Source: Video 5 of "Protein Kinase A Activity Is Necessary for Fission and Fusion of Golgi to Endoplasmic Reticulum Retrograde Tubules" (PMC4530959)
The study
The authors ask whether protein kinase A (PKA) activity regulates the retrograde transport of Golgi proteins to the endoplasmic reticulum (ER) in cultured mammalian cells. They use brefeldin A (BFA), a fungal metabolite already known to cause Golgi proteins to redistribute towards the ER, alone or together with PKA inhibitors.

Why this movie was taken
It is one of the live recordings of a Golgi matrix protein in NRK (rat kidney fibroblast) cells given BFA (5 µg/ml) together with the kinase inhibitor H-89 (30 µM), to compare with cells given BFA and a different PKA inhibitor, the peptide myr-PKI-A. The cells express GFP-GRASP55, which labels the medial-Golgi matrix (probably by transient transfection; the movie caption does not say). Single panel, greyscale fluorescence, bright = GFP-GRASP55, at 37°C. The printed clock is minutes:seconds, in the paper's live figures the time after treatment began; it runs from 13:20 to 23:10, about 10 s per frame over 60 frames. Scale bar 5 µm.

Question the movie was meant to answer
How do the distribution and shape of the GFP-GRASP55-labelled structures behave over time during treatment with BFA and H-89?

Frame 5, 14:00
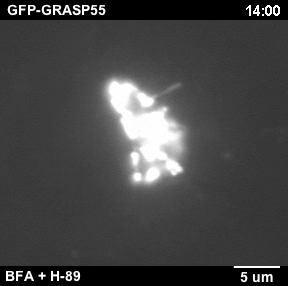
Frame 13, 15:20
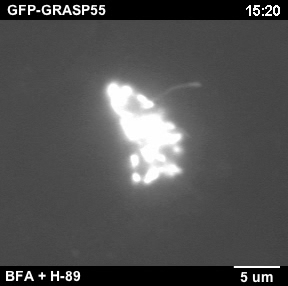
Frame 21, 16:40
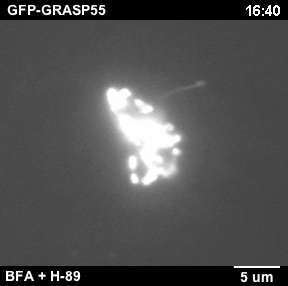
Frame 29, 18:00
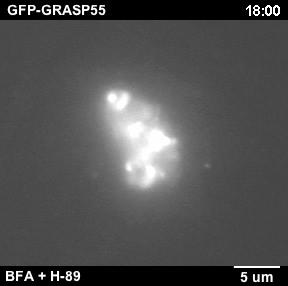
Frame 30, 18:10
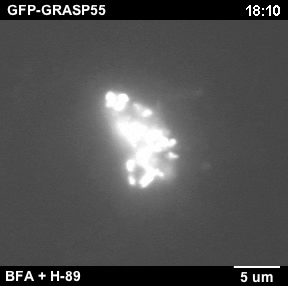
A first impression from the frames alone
The tubule moves sideways with the Golgi and withdraws along the line it grew on, so its track may belong to the Golgi. Seen: between about 14:00 and 23:10 the tip moves roughly 2.5 µm across the tubule's own axis, and the elongated lobe moves by about the same amount. During the hold at 18:40-21:20, tip and lobe both shift about 0.8 µm sideways while tubule reach barely changes. Measured from the lobe, the tip keeps nearly the same sideways offset during growth, hold and withdrawal, and its position at 23:10 is close to that at 14:00. Inference: a tip pinned to a fixed ER site or distant microtubule should make the tubule pivot or bend, not translate. The tubule and its support may therefore move as one unit with the Golgi, for example on a microtubule anchored at the Golgi. The notes mention the shared shift only as a correction and did not use it to discriminate between supports. Whole-cell or stage movement could produce the same result.

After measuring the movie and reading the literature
One Golgi tubule drifts sideways with its Golgi
In one cell, one thin tubule growing from a drug-treated Golgi was carried sideways with the part of the Golgi it grew from, but it also swung and bent, so the movie cannot tell whether its rail is fixed to the Golgi.

Two tests would decide whether the tubule's track belongs to the Golgi: labelled microtubules, and a marker of ER or cytoplasm beside the tip. Neither exists here. The substitute I tried, background texture ahead of the tip, gave no usable match. What follows is one tubule in one cell.

In this cell, given brefeldin A and H-89, a thin GRASP55 tubule grows from the upper flank of the Golgi, holds, then shortens. Between 14:00 and 23:10 its tip moves 2.47 µm down and 1.50 µm left; the lobe at its base moves 2.79 and 1.40 µm. During the hold they move 0.85 and 0.67 µm down with little change of reach. This part of the first reader's account is right.

Stage drift does not explain most of it. The lower Golgi moves less than half as far as the upper, and a faint cluster far to the left is nearly still in windows when tip and lobe move. Some common movement, 0.35-0.9 µm, does occur around the refocus and at the end.

The stronger account fails. The sideways offset from the lobe swings by 1.07 µm. The base slope falls from 31° to 0° and recovers to 17-19°. As the tubule grew, the tip stayed at one height while the lobe sank 0.82 µm; later the tip moved further sideways than the lobe. The growth and withdrawal lines also differ in angle in the lobe's frame, 19.9° against -2.5°. In favour, the withdrawing tip lies 0.09 µm from its growth path measured from the lobe. But any attached tubule must come back to its base: attachment alone, with a random angle, does as well in 8% of draws, and during the hold the distance is 0.35 µm.

The simplest account is that the compacting Golgi carries its tubule, probably with surrounding material, while the tubule bends. Texture to the right of the Golgi drifts the same way, but weakly and perhaps through the Golgi's own glow. A flexible microtubule held by the Golgi is neither shown nor excluded.

No other movie repeats it: in S2, S4 and S8 the reference lobes move too little, and in S8 tip and Golgi do not move equally. S1 was only viewed. The source paper already reports retraction along the same path and a cytoskeletal track; a review proposes Golgi-anchored microtubules as routes. Figs 4, 6, 7 and S4-S6 do not plot this movement. What remains new is a small measured co-movement in one case.

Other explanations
1) Microtubule anchored at the Golgi (the reader's idea), about 13%. For: smallest retrace distance in the lobe frame, 0.09 µm. Against: an attachment-only null matches it in 8% of draws; offset swing 1.07 µm and proximal angle 31° to 0° exclude a stiff rail fixed to the lobe; tip height stayed fixed while the lobe sank 0.82 µm during growth. The deciding test, labelled Golgi-nucleated microtubules, cannot be run here.
2) Whole-cell or stage movement as main cause, about 17%. For: the far cluster shifts about 3.3 px across the refocus and about 5 px by the last block (0.35-0.9 µm may be common), and a perinuclear contour also moves. Against: Golgi parts move unequally and the cluster is nearly still when tip and lobe move.
3) Tip held by a site stationary throughout, about 6%. Against: hold movement of 0.85 µm, or about 0.5 µm after subtracting the cluster. For: constant tip height in frames 6-21, so a stationary track during growth alone is possible. A tip held by an ER site that itself moves is not excluded and is counted under the best explanation.
4) Focus or tracking error, about 5%: real at frames 27-31 only.
Remaining few per cent: other.

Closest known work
PMC4530959 (source; opened in passages) is nearest: tubules bend while extending and retract on the same path, read as a cytoskeletal track. New here: only the measured sideways co-movement of 1 tubule with its moving Golgi lobe.
PMC4639703 (review of Golgi-derived microtubules; opened in passages): already proposes Golgi-anchored minus ends as defined routes for ER-Golgi traffic in both directions; no tubule co-movement found in the passages returned.
PMC10008531 (mitochondria and cytoskeletal scaffolding; not opened), PMC4021352 (motors in ER-Golgi transport; not opened), PMC4113106 (centrosome-Golgi nexus; not opened): background only.
Eight searches listed no paper describing the co-movement in title or opening; older live-imaging papers on BFA tubules did not come up, so absence from print is not established.

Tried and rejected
Lower-left spot as fiducial: moves 4-5 px down and passes under the label bar, usable to frame 41 only. Perinuclear contour: low, unstable correlation. Right-hand puncta: intermittent. Cytoplasm ahead of the tip and above it: match 0.30-0.47 ahead, and 0.26-0.31 above after refocus, no usable answer. Second tubule: intermittent. Growth versus withdrawal line angle: lobe frame 19.9° versus -2.5°, lab 7.0° versus 13.7°; this goes against exact retrace in the lobe frame and does not favour it over the lab. Other movies: Golgi hardly moves. Automatic tip at frame 29 wrong, removed.

